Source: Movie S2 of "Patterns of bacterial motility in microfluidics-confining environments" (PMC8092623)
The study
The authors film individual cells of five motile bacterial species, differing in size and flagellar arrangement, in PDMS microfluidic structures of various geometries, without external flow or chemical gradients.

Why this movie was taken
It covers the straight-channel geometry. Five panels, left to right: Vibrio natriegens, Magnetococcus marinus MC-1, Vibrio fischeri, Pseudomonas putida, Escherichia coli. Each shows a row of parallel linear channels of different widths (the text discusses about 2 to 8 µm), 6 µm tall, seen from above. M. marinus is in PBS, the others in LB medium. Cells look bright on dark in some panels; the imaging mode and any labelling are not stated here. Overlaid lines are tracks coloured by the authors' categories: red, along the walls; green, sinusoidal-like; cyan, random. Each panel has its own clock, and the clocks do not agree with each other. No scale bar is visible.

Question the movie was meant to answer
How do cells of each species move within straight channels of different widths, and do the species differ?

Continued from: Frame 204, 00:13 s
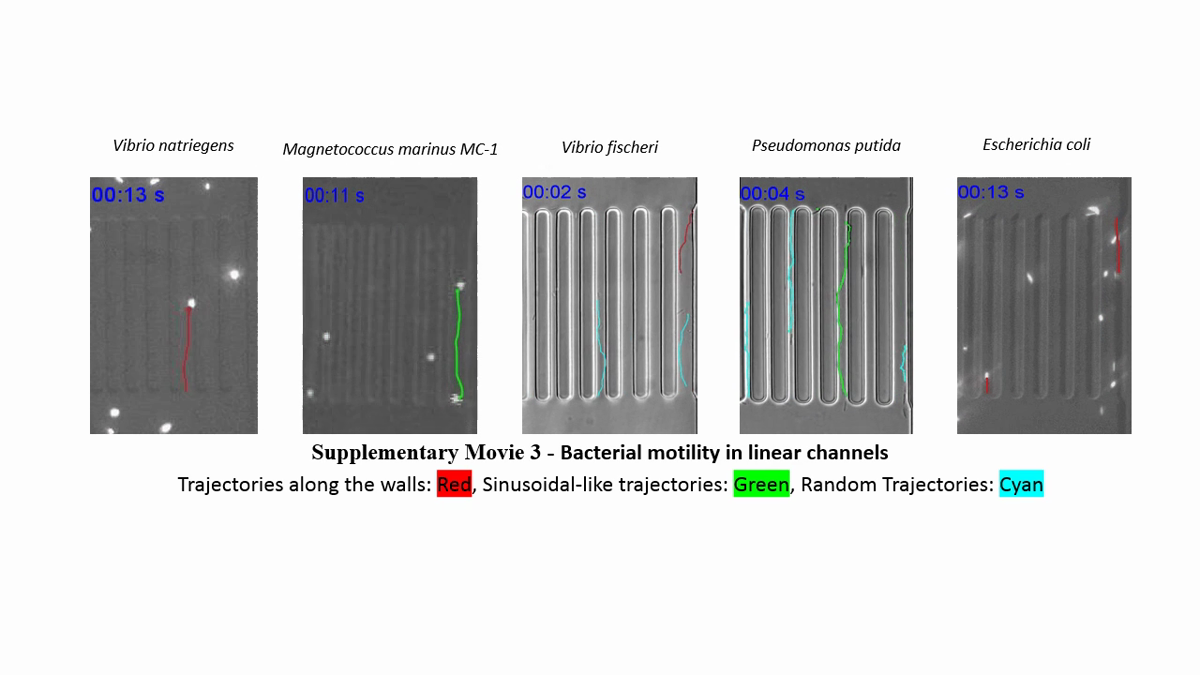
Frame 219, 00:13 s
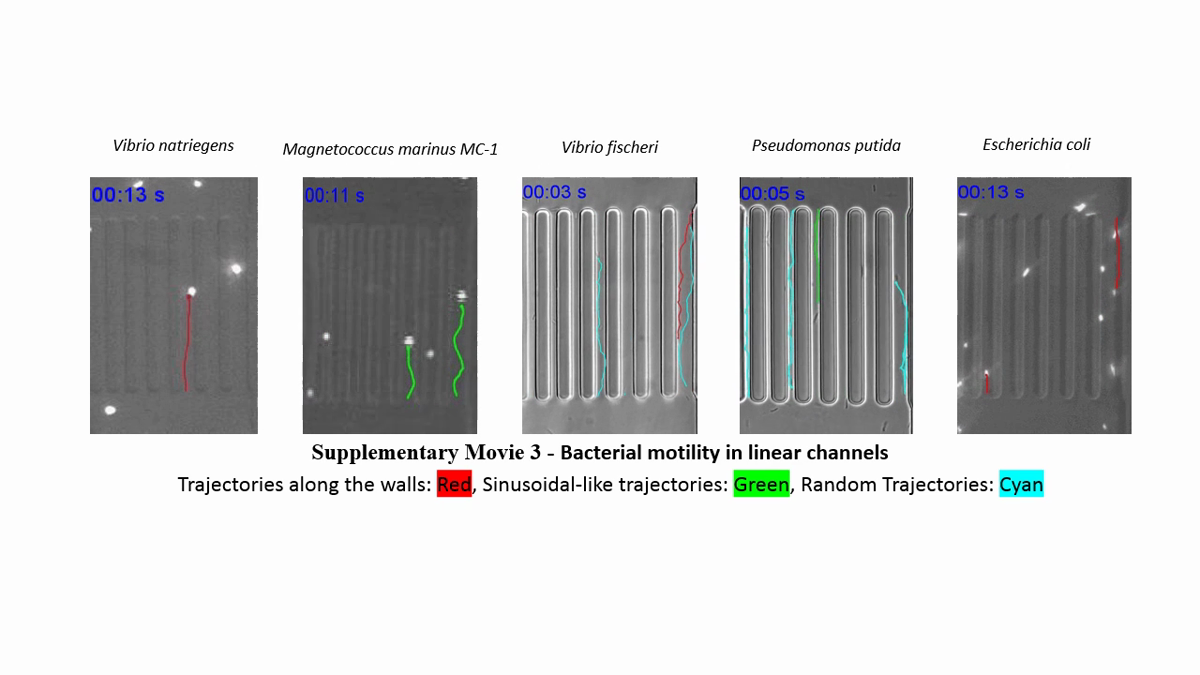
Two M. marinus cells take differently shaped paths through the same outermost channel, so the weaving does not depend on channel width alone. The leader finishes on a nearly straight path and swims out into open fluid. Its follower swings visibly from side to side while covering just over half the corridor, yet it advances along the axis at about the same rate as the leader over this stretch. It must therefore swim a longer path, and probably somewhat faster. Differences in entry angle, in how the cell rebounds from the walls or in closeness to floor or ceiling could each explain this. My suggestion that narrower channels account for the straighter tracks is weakened. A third cell enters another channel from open fluid and weaves about a third of the way along.

The slow V. natriegens rod creeps on along its wall without reversing. In the outermost lane, the very bright cell that has crept along since the start slows to a halt nearly three-quarters of the way through. One E. coli wall track lengthens slightly while the other stays put; V. fischeri and P. putida are still replaying.

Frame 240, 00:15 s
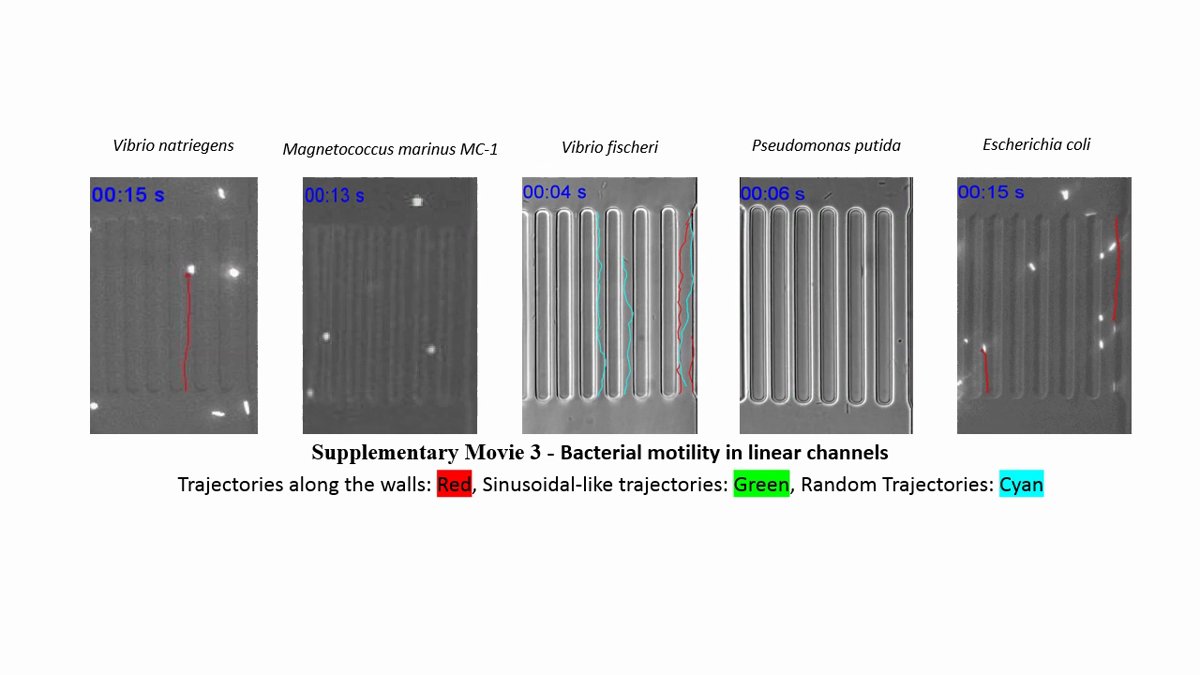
Both M. marinus cells cross their channels and swim straight out into open fluid, leaving only compact neighbours behind: two motionless, and one that has now crept about a quarter of its channel since 3 s. The swimmers move along the axis at similar speeds although their paths differ, and each path changes along its length. The outermost cell's wide early swings shrink over the second half before it shifts sideways at the mouth, and the other soon settles onto a nearly straight line. Since swing size changes within one corridor, the walls may gradually centre or align a cell that entered at an angle.

The slow V. natriegens rod gains roughly another tenth of its channel, steadily and without reversing. The bright cell in the outermost lane, which had just halted, starts to slip back a little, so it is not yet fixed in place.

The E. coli cell I suggested was held at the surface abruptly speeds up several-fold along its wall after seconds of slow creep, so it was not permanently stuck; release from a temporary hindrance fits better than a slow swimmer. The other wall-follower continues in the opposite direction, also without visible reversal. V. fischeri and P. putida are still replaying.

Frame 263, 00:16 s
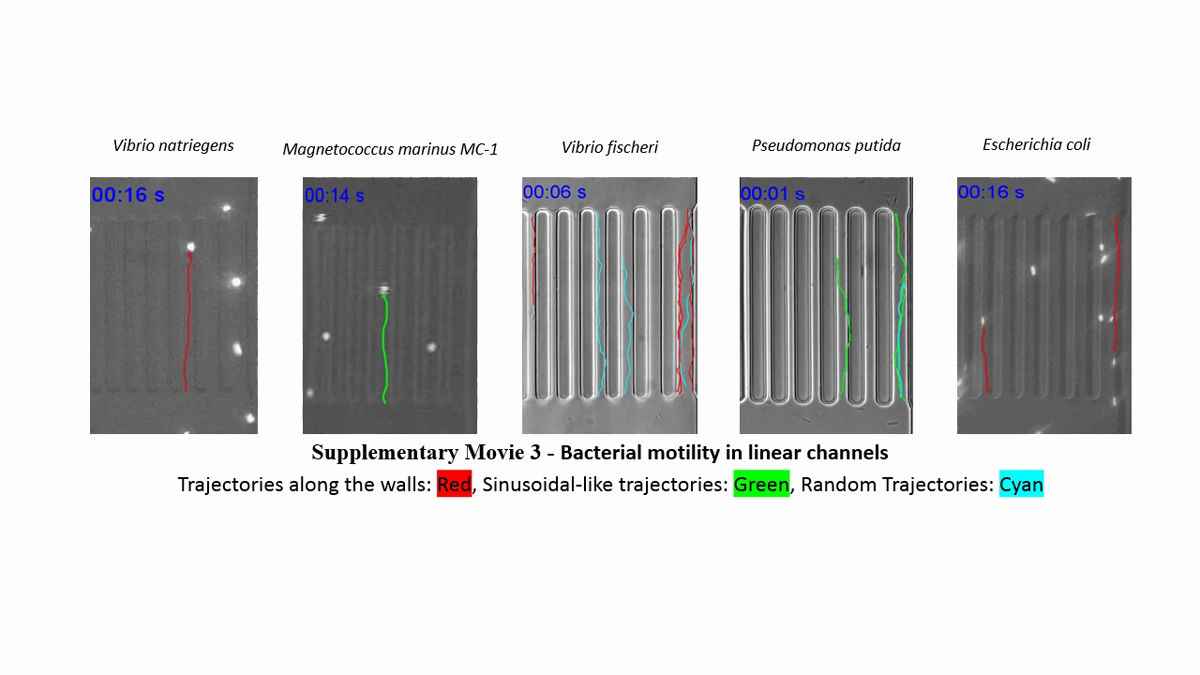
An M. marinus cell carries its speed from open fluid into a channel. It approaches the mouth, enters and covers about 60% of the corridor at a nearly constant pace, weaving only gently and still split into comb-like streaks. This suggests the walls add little drag for this cell, or that its two flagellar bundles have thrust to spare. Two compact neighbours remain still, and the third has almost stopped creeping.

The slow V. natriegens rod keeps its heading along the wall, gaining about 13% of the channel and nearing the far end. An untracked rod enters beside the outermost partition from the same end and moves over twice as fast. Individual propulsion thus seems to vary here too, although this cell's lane may be wider. The bright cell in that lane slips back a little further and then stops.

The two wall-classed E. coli swim in opposite directions, each gaining about 16% of channel length without visible reversal. Their now similar pace favours temporary hindrance, rather than a persistently weak motor, as the cause of the one cell's earlier stall. V. fischeri continues its replay, and P. putida has restarted again.

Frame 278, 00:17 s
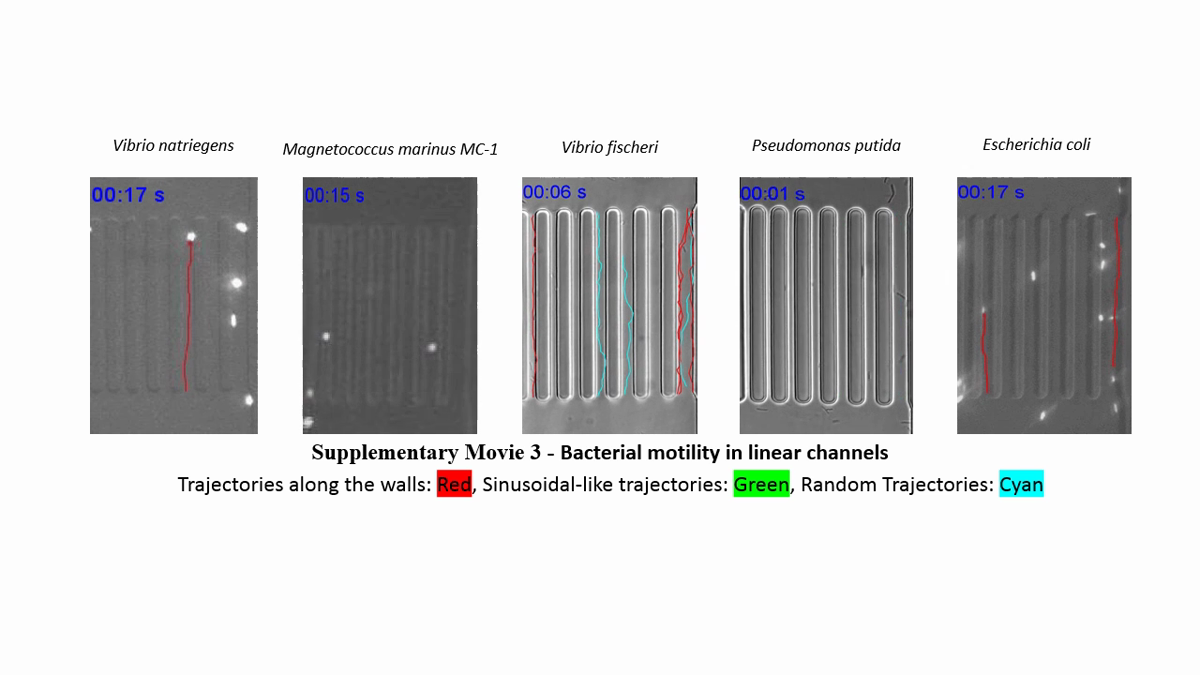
The M. marinus cell leaves its channel without a clear change of pace. Its speed over the last stretch of corridor is much the same as in open fluid beyond the mouth, at most slightly lower, and it holds its heading until it swims out of view. This supports the idea that the side walls cost it little, although the floor and ceiling may also affect it outside. Another streaked cell arrives at the opposite margin.

The slow V. natriegens rod creeps about 7% farther along its wall and nears the exit. The untracked rod in the lane beside the outermost partition moves more than twice as fast toward the bright cell, which now stays put, while another rod turns into the lane from the far end. The bright cell crept most of the way along this lane before slipping back, so it is a weak swimmer that has come to rest, perhaps by sticking, rather than one that was always inactive. It may become an obstacle for both.

The two E. coli wall-followers advance about 7% and 10% in opposite directions, with no visible reversal. V. fischeri and P. putida add only replay.

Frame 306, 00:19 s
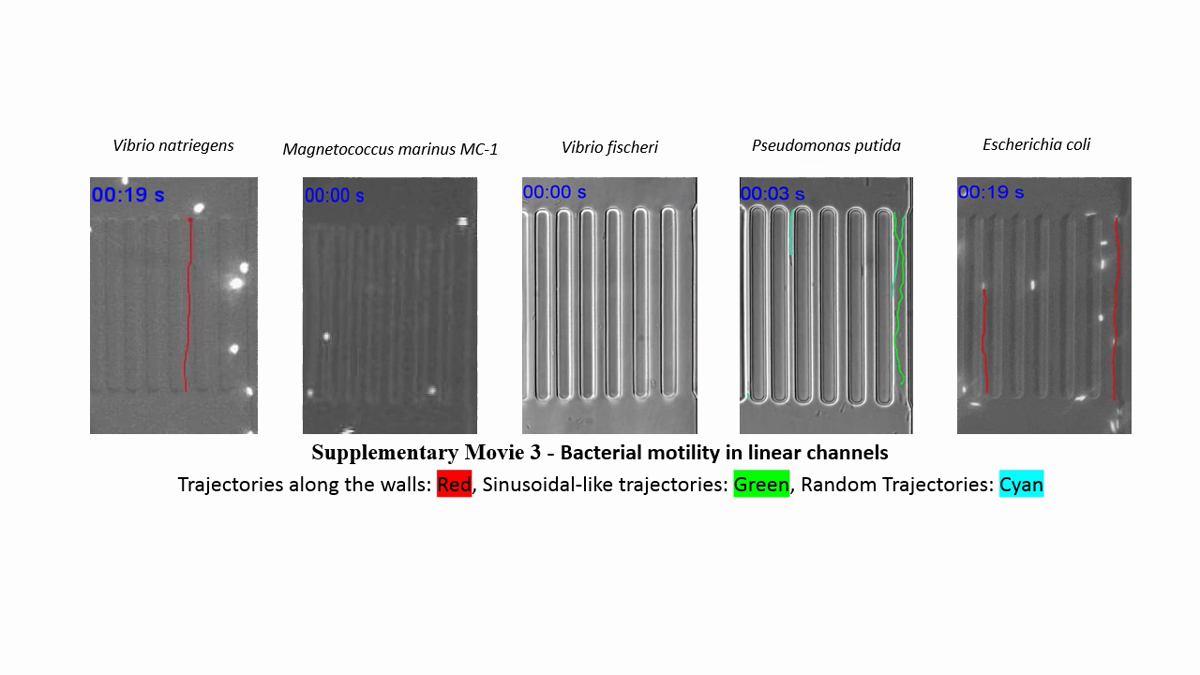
The slow V. natriegens rod finally leaves its channel and almost at once veers sideways at an angle into open fluid. Having kept a nearly straight course all the way, it turns just as the wall ends, which supports the idea that the wall, rather than the cell's own steering, kept it straight. A small reorientation on exit could also contribute.

In the outermost lane, the faster rod reaches the stationary cell, lies hooked against it and then can no longer be told apart from it. It does not reappear beyond, so it has probably stalled or stuck there, though loss of focus is possible. The rod from the other end slows slightly on approach and now almost touches the same cell, while two more follow along the faster rod's route. The obstacle I predicted has now held up one swimmer.

One M. marinus cell weaves gently along about three-quarters of a channel at constant pace before its panel restarts. One E. coli wall-follower reaches its channel end; the other gains about 14%. V. fischeri and P. putida show replay.

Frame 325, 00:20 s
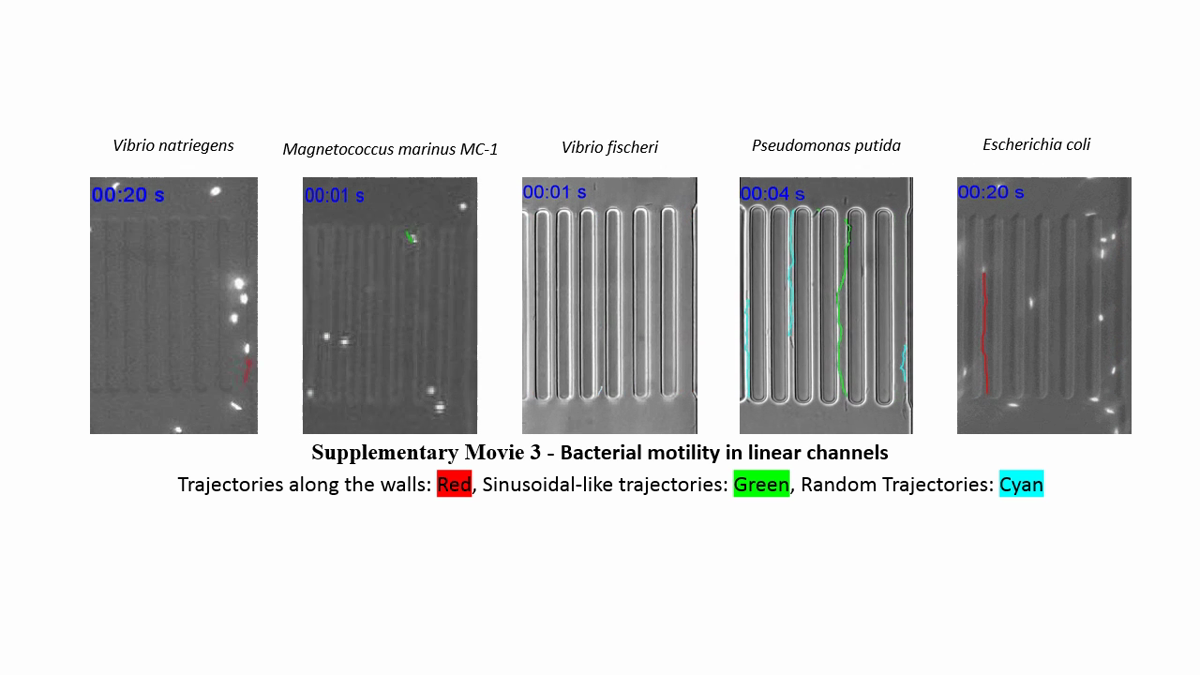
A V. natriegens rod squeezes past the stationary cell in the outermost lane instead of jamming against it. The rod from the far end reaches that cell, overlaps it, then appears on the other side with its heading and pace almost unchanged, slightly to one side. Some exchange of identity during the overlap remains possible, especially as another rod vanished there earlier, but a pass is simplest: sustained flagellar thrust plus a small sidestep, as in the earlier head-on meeting.

Two rods now swim toward it from the opposite end. The rear one, starting a wall-classed track, is gaining on the leader, so another close encounter is likely. The slow rod keeps swimming diagonally away into open fluid.

The remaining E. coli wall-follower gains about 9% of its channel without visible reversal, while the lone untracked cell that reversed earlier, after hovering for about 4 s, swims a similar distance the opposite way, arguing against a shared drift. M. marinus, V. fischeri and P. putida are replaying.

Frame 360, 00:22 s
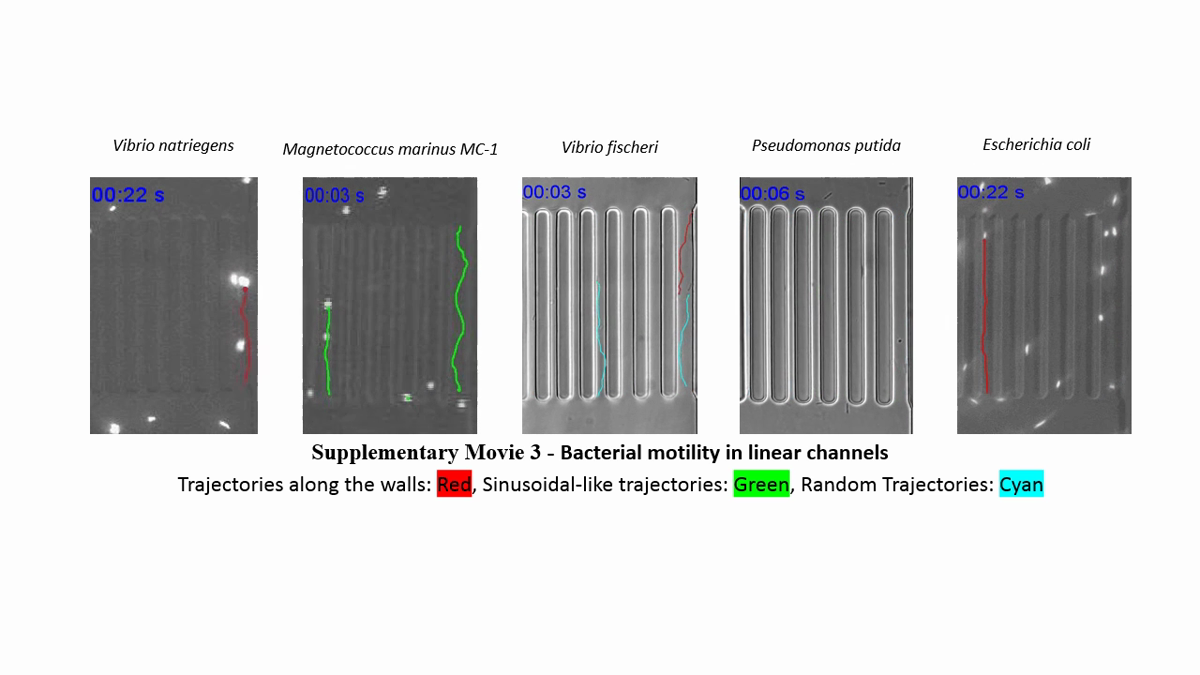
Three V. natriegens rods thread past one another in the outermost lane, so neither opposing traffic nor crowding stops them for long. The rod coming the other way passes the leader and then the tracked rod. The leader barely advances for about half a second as it is passed, probably because contact holds it back, then regains its pace; the tracked rod shows no such delay and gains over a third of the channel in all. Brief steric contact can thus interrupt progress, but a small sidestep is enough to free the flagellar thrust. Matched speeds and headings favour a pass over a swap by reversal, although overlap leaves identities uncertain.

The tracked rod has now caught the leader, and both have drawn up to the stationary cell, apparently on opposite sides. Whether they clear it is not yet visible.

The E. coli wall-follower gains nearly a fifth of its channel and nears the end without visible reversal, while an untracked cell swims the opposite way. M. marinus, V. fischeri and P. putida add only replay.

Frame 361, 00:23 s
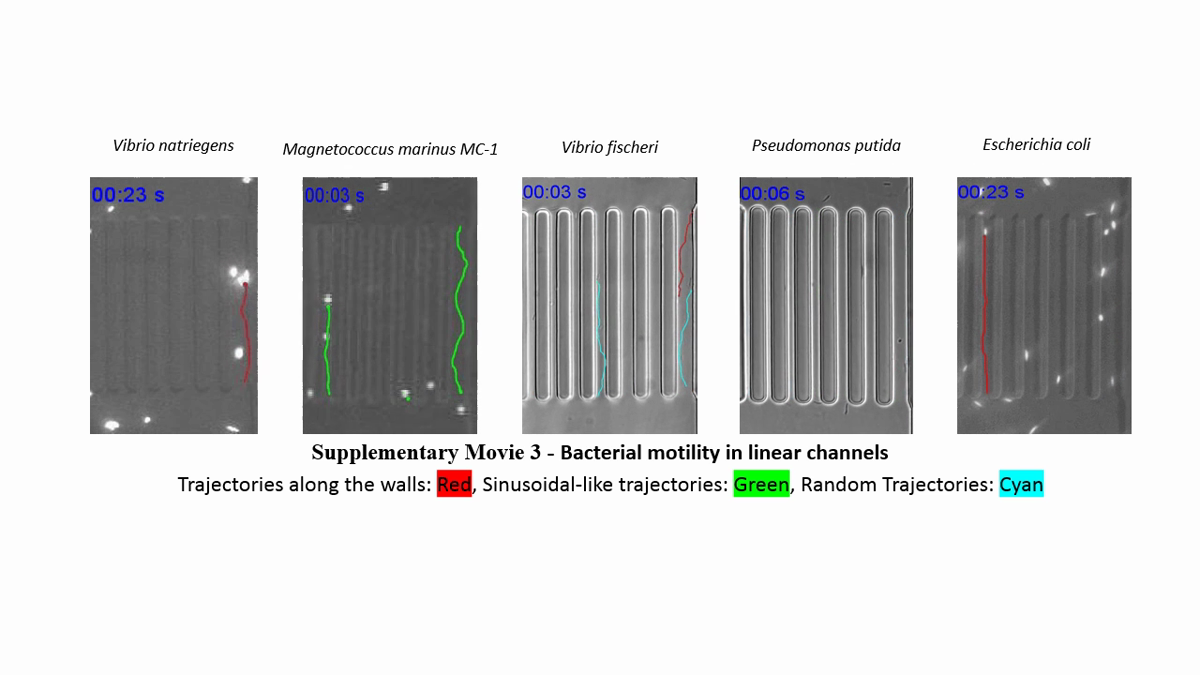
The leading *V. natriegens* rod keeps swimming as it draws alongside the stationary cell, so this tight spot has not jammed it. Over what looks like a short interval, it gains about 4% of the channel and edges ahead of the clump, while the rod that already passed moves a similar distance the other way. The tracked rod gains slightly less, perhaps 3%, and now merges with the stationary cell into one irregular bright shape. Contact may be slowing it, but the difference is too small to be sure, and clearance is not yet visible for either cell.

The *E. coli* wall-follower creeps to its channel end as the untracked cell elsewhere advances slightly the opposite way, so both remain self-propelled without visible reversal. *M. marinus*, *V. fischeri* and *P. putida* are still replaying.

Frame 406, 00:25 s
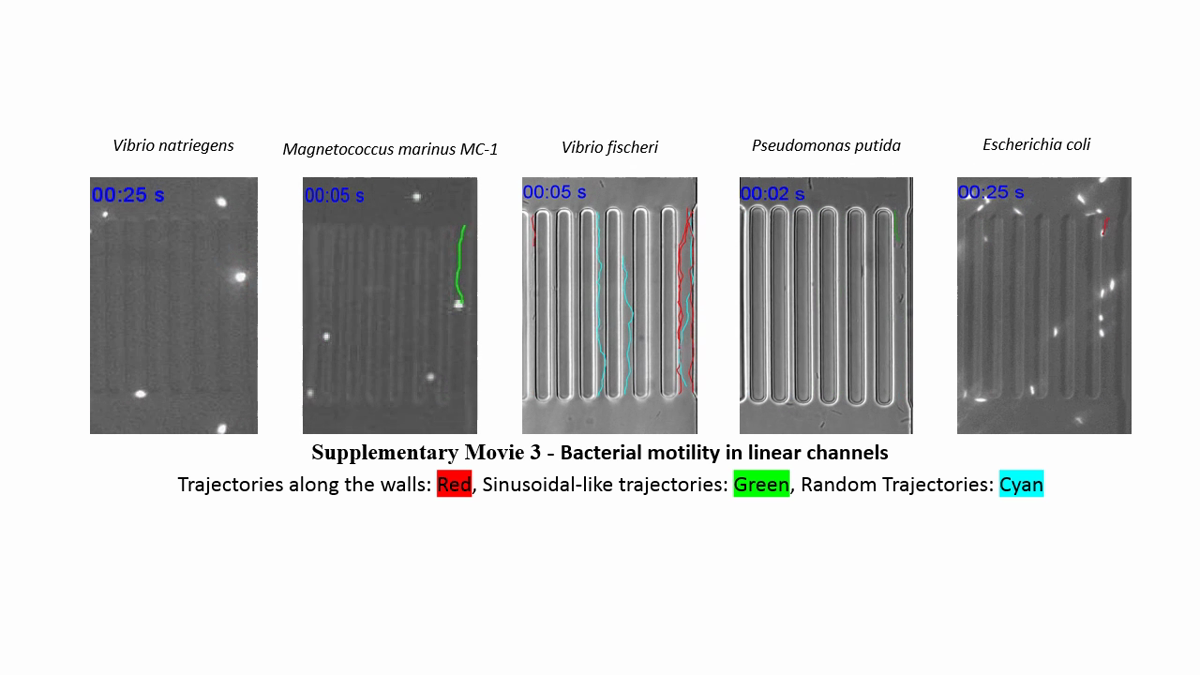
Both *V. natriegens* rods clear the stationary cell and leave the outermost lane, so this crowded encounter ends as a pass, not a jam. The rod that had merged with the stationary cell separates within a moment. It probably then overtakes the leader, because the faster of two side-by-side rods runs just ahead of the tracked path, on the same side. That rod swims straight out into open fluid, while the slower one exits behind it and drifts slightly sideways. The rod travelling the other way also leaves. The stationary cell holds its place throughout, which favours attachment over simple crowding, and this lane is evidently wide enough for swimmers to pass it. Different flagellar thrust probably sets the rods' different speeds, since they share the same surroundings.

One *E. coli* starts a short wall-classed track from a channel mouth, too brief to judge persistence. *M. marinus* and *V. fischeri* continue their replays, and *P. putida* has restarted.

